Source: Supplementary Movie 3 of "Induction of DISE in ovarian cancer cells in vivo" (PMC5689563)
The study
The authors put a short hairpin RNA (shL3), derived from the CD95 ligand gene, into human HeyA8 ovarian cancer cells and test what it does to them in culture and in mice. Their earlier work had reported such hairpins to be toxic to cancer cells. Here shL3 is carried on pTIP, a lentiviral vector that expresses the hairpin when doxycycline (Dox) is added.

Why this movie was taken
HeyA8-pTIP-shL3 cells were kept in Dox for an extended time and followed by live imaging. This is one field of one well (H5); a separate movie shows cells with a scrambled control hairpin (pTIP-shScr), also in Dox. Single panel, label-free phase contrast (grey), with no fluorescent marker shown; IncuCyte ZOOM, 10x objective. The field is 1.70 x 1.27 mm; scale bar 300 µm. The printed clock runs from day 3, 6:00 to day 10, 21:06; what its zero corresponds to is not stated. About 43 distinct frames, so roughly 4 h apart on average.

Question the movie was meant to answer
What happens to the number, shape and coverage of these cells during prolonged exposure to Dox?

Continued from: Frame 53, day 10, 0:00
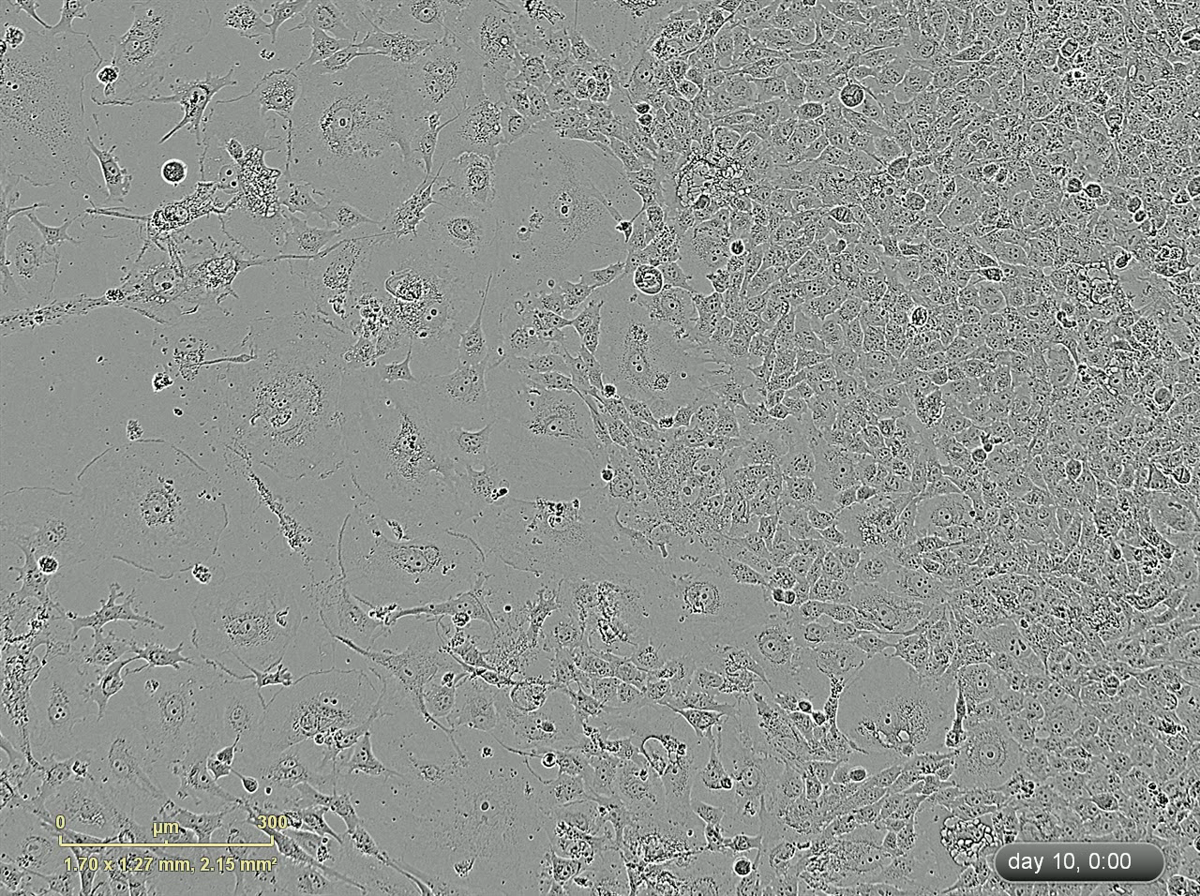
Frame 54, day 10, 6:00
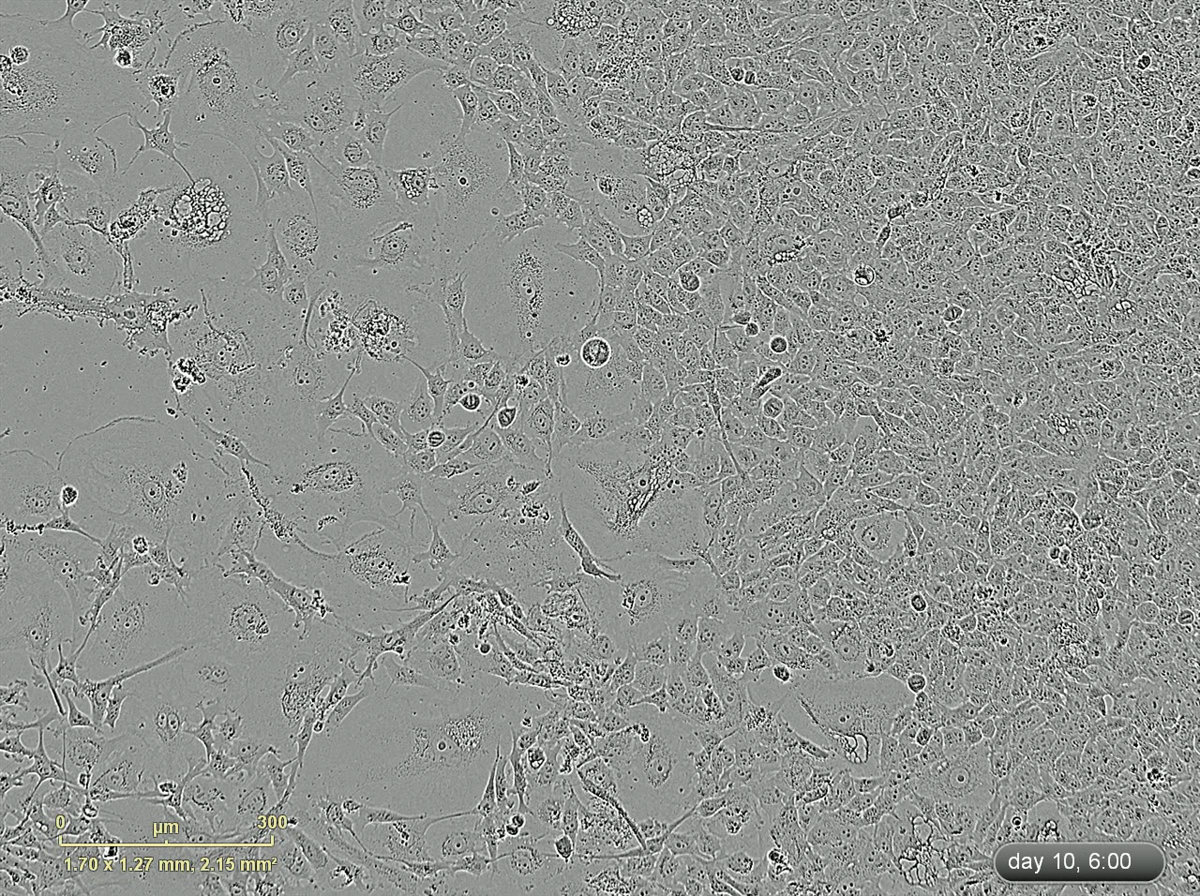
The small-celled population regains its advance and repacks into a smoother sheet. Many cells rounded at 0:00 have flat neighbours in their places, and two newly rounded cells near the layer's border carry dark midline bars, probably metaphase plates, so cycling continues in Dox. Closely fitted polygons are evident again, so the looser packing I noted was temporary. Small cells also re-enter the upper border, narrowing one giant's clear sheet; the dense strands lower down largely disperse. Crawling, as well as division, must contribute over only 6 h.

Giants enclosed by the layer mostly lose space. One persists with its nucleus and a reduced sheet, but a vacuolated mass farther right becomes an angular mesh and the clear patch beside it is covered, probably as failing cells are squeezed or overrun. Outside the layer, the granular clump in the upper left is no longer there; a rounded, vacuole-packed giant nearby may be the same cell, now failing. The round vacuolated border body probably persists, displaced about 130 µm, supporting death.

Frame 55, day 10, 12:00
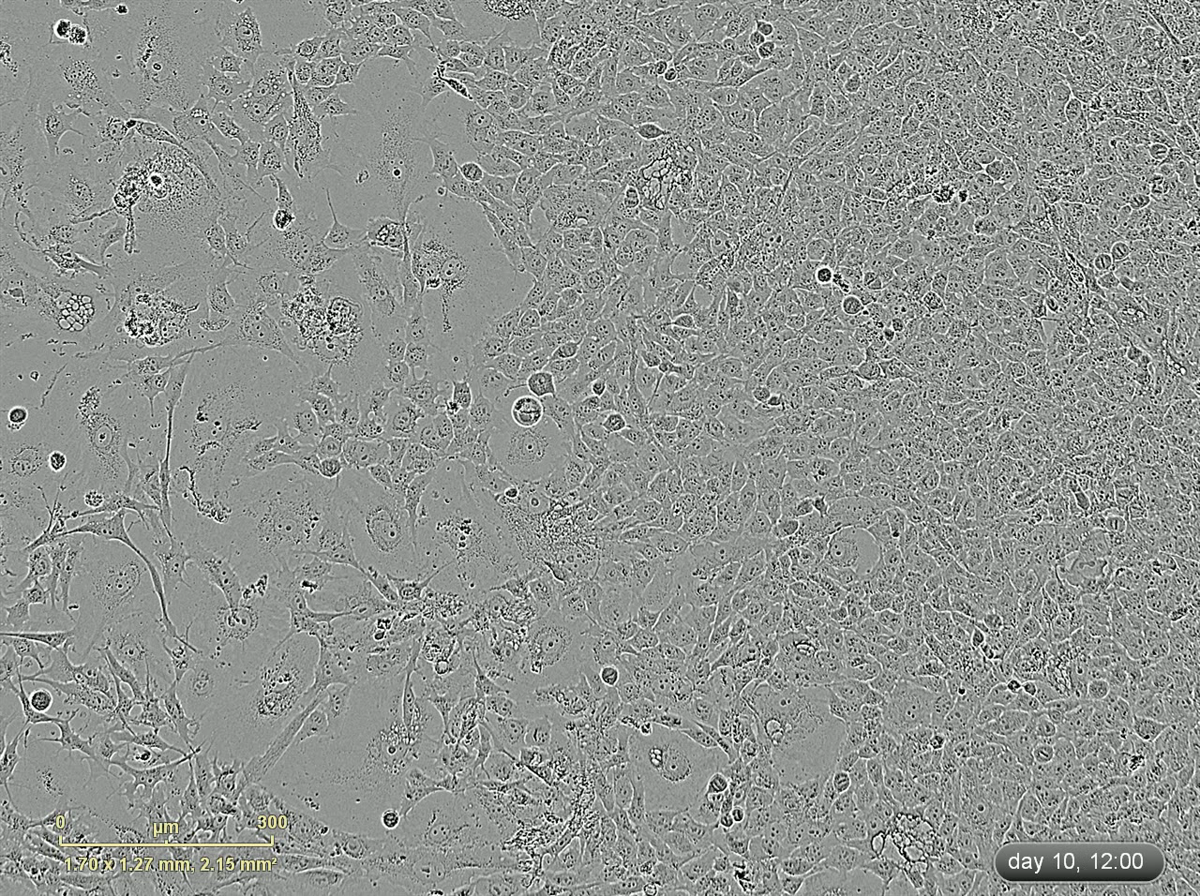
The small-celled population surges forward again, now advancing as a connected sheet. Its middle border moves roughly 100 to 200 µm into giant-held ground, and giants enclosed well behind that front shift the same way by about 50 µm. Crowding pressure from behind is probably helping crawling cells at the edge. The layer keeps cycling despite being confluent: both candidate metaphase cells have flat cells in their places, while new barred round cells appear, including an adjacent pair with parallel dark bars, probably daughters in telophase. Contact therefore has not stopped division in Dox.

Two border giants lose their broad sheets. The one with coarse strands is largely replaced by small cells and a granular patch, perhaps its contracted body, while the upper one probably retreats outward, trailing a granular tail. The round vacuolated body rides along the border, still unspread and probably dead. In the sparse left region, the thick granular strand is gone, and vacuole-packed giants persist among increasing small cells.

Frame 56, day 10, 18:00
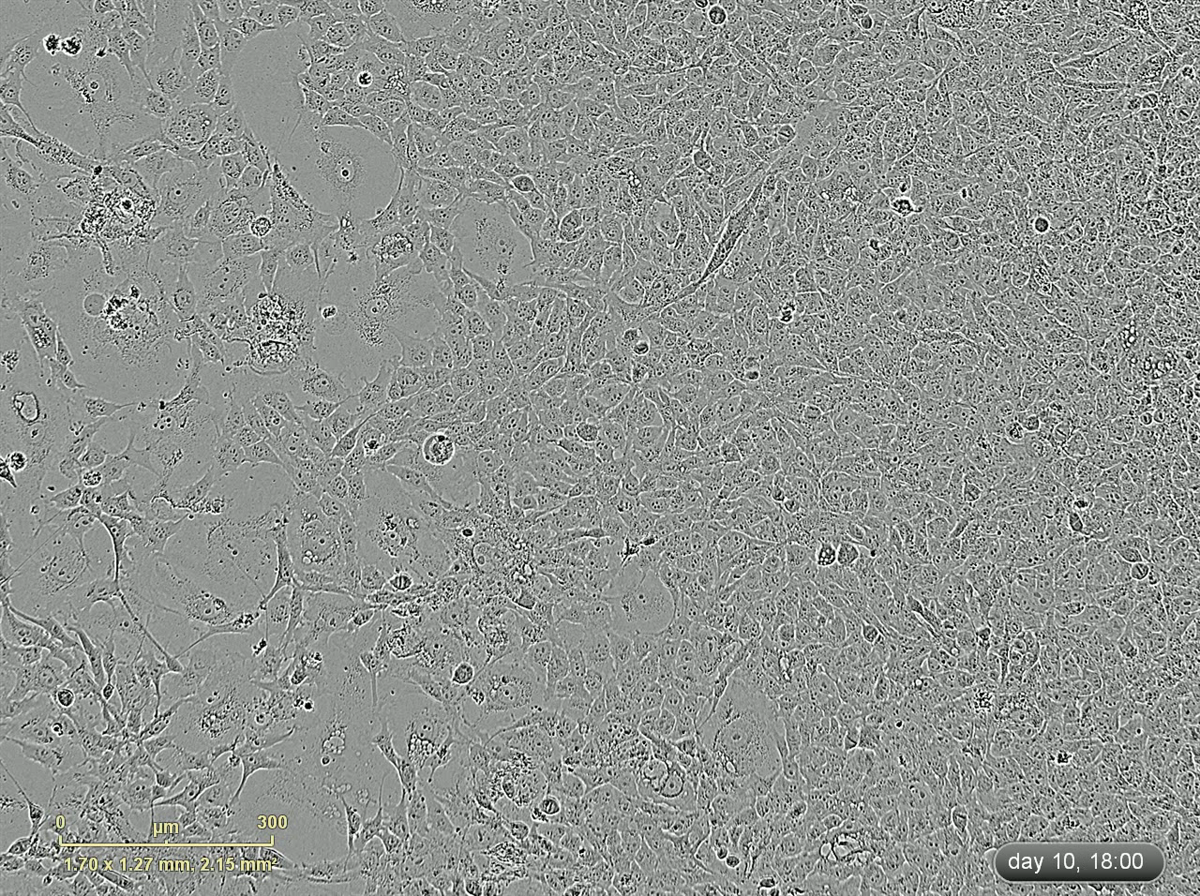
The small-celled sheet keeps advancing while cells inside it keep dividing, so growth, crowding and crawling are probably all driving the takeover. Its middle and upper border moves outward by roughly 100 µm, and debris and several enclosed giants behind it shift about 50 to 75 µm the same way, supporting collective movement. The paired barred cells have flat cells in their places, as expected after telophase, and another barred round cell appears lower in the layer.

Giants yield unevenly. The ringed giant sheet deep in the layer is no longer visible, probably overrun or squeezed. At the upper border, another giant shifts outward and keeps a broad, smooth sheet, although small cells now flank it. In the upper left, one giant gathers into a granular clump while its neighbour re-spreads, so contraction is still reversible. The unspread vacuolated body is carried about 140 µm with the border. New vacuolated clusters and dense debris within the layer suggest continuing stress and some death, outweighed by growth.

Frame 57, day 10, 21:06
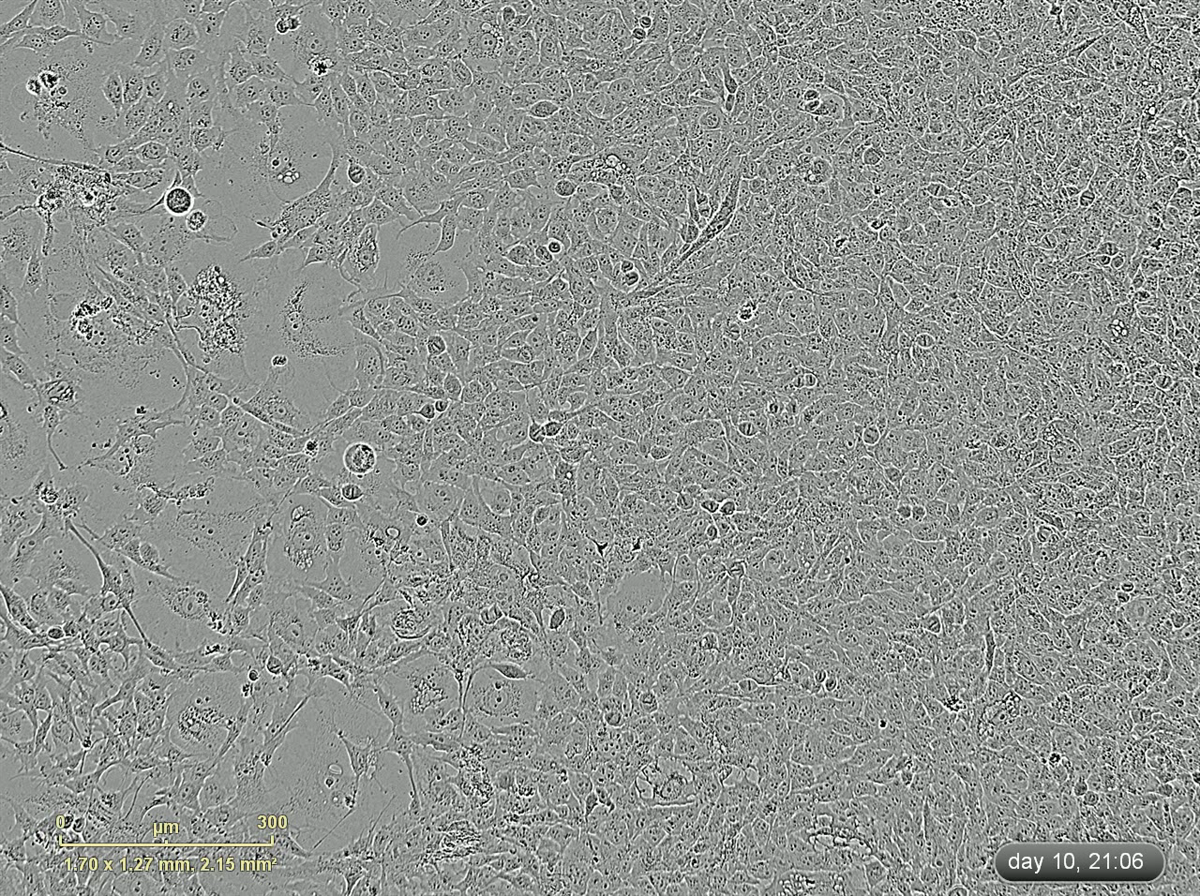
The small-celled sheet is still pushing outward at the end of the movie, but unevenly. Several giants ahead of its middle and upper border shift away by about 80 to 110 µm, and the vacuolated round body is carried a similar distance. Cells deeper in the layer shift much less, so this is probably local collective flow driven by crowding and crawling. Toward the lower margin a giant still holds a broad, clear sheet, so the takeover is incomplete.

Cycling continues: new round cells carry dark midline bars, one beside the vacuolated body, while the barred cell lower in the layer has flat neighbours in its place. In the upper left, a broad, flat cell is probably the one that has rounded into a dense sphere about 40 µm wide, still tethered, either attempting mitosis or detaching.

Over the movie, early stalling and giant-cell formation thus give way to near-confluent small cells that entered from the right and kept dividing in Dox. The authors describe these as resistant cells. Why they resist is not visible here: lost or weak shL3 expression and acquired tolerance would look the same.

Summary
Dox switches on shL3, a hairpin expected to silence genes through Dicer and Argonaute, in HeyA8 cells that normally crawl, divide and crowd. At day 3, 6:00 about 85 mostly spindle-shaped cells were attached, up from about 20 at day 0. Through day 6, 6:00 their number drifted down to about 70 while many became giant sheets, some apparently multinucleate, so growth probably continued through failed division, alongside some death. Giants still crawled, pulled long tails, contracted and re-spread, and vacuoles came and went; at least one probably rounded and divided on day 8.

From about day 7, 0:00 small cells entered across the right border, rising from about a dozen at 3:00 to 40 or more by 21:00, too fast for local division alone. From day 8 they filled gaps, and barred round cells, probably metaphases, were replaced by flat cells. By day 10, 0:00 they formed a confluent layer over roughly half the field; by day 10, 21:06 it covered most of it, displacing or overrunning giants. Crowding, crawling and division probably drove this together. The authors' legend calls them resistant cells growing in from the right.

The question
The movie answers this clearly for number, shape and coverage in this field, but only partly for cause. Number stalls, falling slightly from day 3, 6:00 to day 6, 6:00, then rises to many hundreds by day 10, 21:06. Shape passes from spindles to giant flat sheets (day 8, 6:00), then to mostly small, packed polygons (day 10, 0:00 and 21:06). Coverage rises first through enlargement, later through invading small cells, with some giants and gaps left. In the companion movies, scrambled-hairpin cells in Dox are already near-continuous at day 6, 6:00, while other shL3 cells in Dox enlarge into giants and remain sparse at day 13, 12:00. Dox alone therefore does not cause the stall, and shL3 probably does, although each comparison is one field and this field shows the H5 clone. With no hairpin readout or lineage tracking, the recovery shows that resistant cells took over, not that the giants recovered, and not how resistance arose.

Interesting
1. Small cells appear first at the right border about day 7 and advance inward, among giants of what the authors call the same H5 clone. Invasion from outside the field is well supported; the basis of resistance is uncertain. They could have lost or silenced the hairpin, express too little, or tolerate it. Sorting them, measuring shL3 loaded on Argonaute, and re-challenging them with a fresh toxic hairpin or siRNA would separate these; clonal barcodes would show whether they existed before Dox.

2. The central elongated giant fills with large vacuoles and loses most of them repeatedly between day 8, 3:00 and day 9, 0:00. This could be macropinocytic or endolysosomal swelling with recovery. I am fairly confident of the cycling, not the mechanism. Dextran uptake, LAMP1 labelling and PIKfyve or macropinocytosis inhibitors would test it.

3. On day 10 giants, debris and the border shift outward together by roughly 50 to 140 µm, while cells inside the confluent sheet keep dividing. This suggests crowding-driven flow with weak contact inhibition; confidence is moderate. Velocity mapping, traction microscopy, and blocking division or contractility would separate growth pressure from crawling.

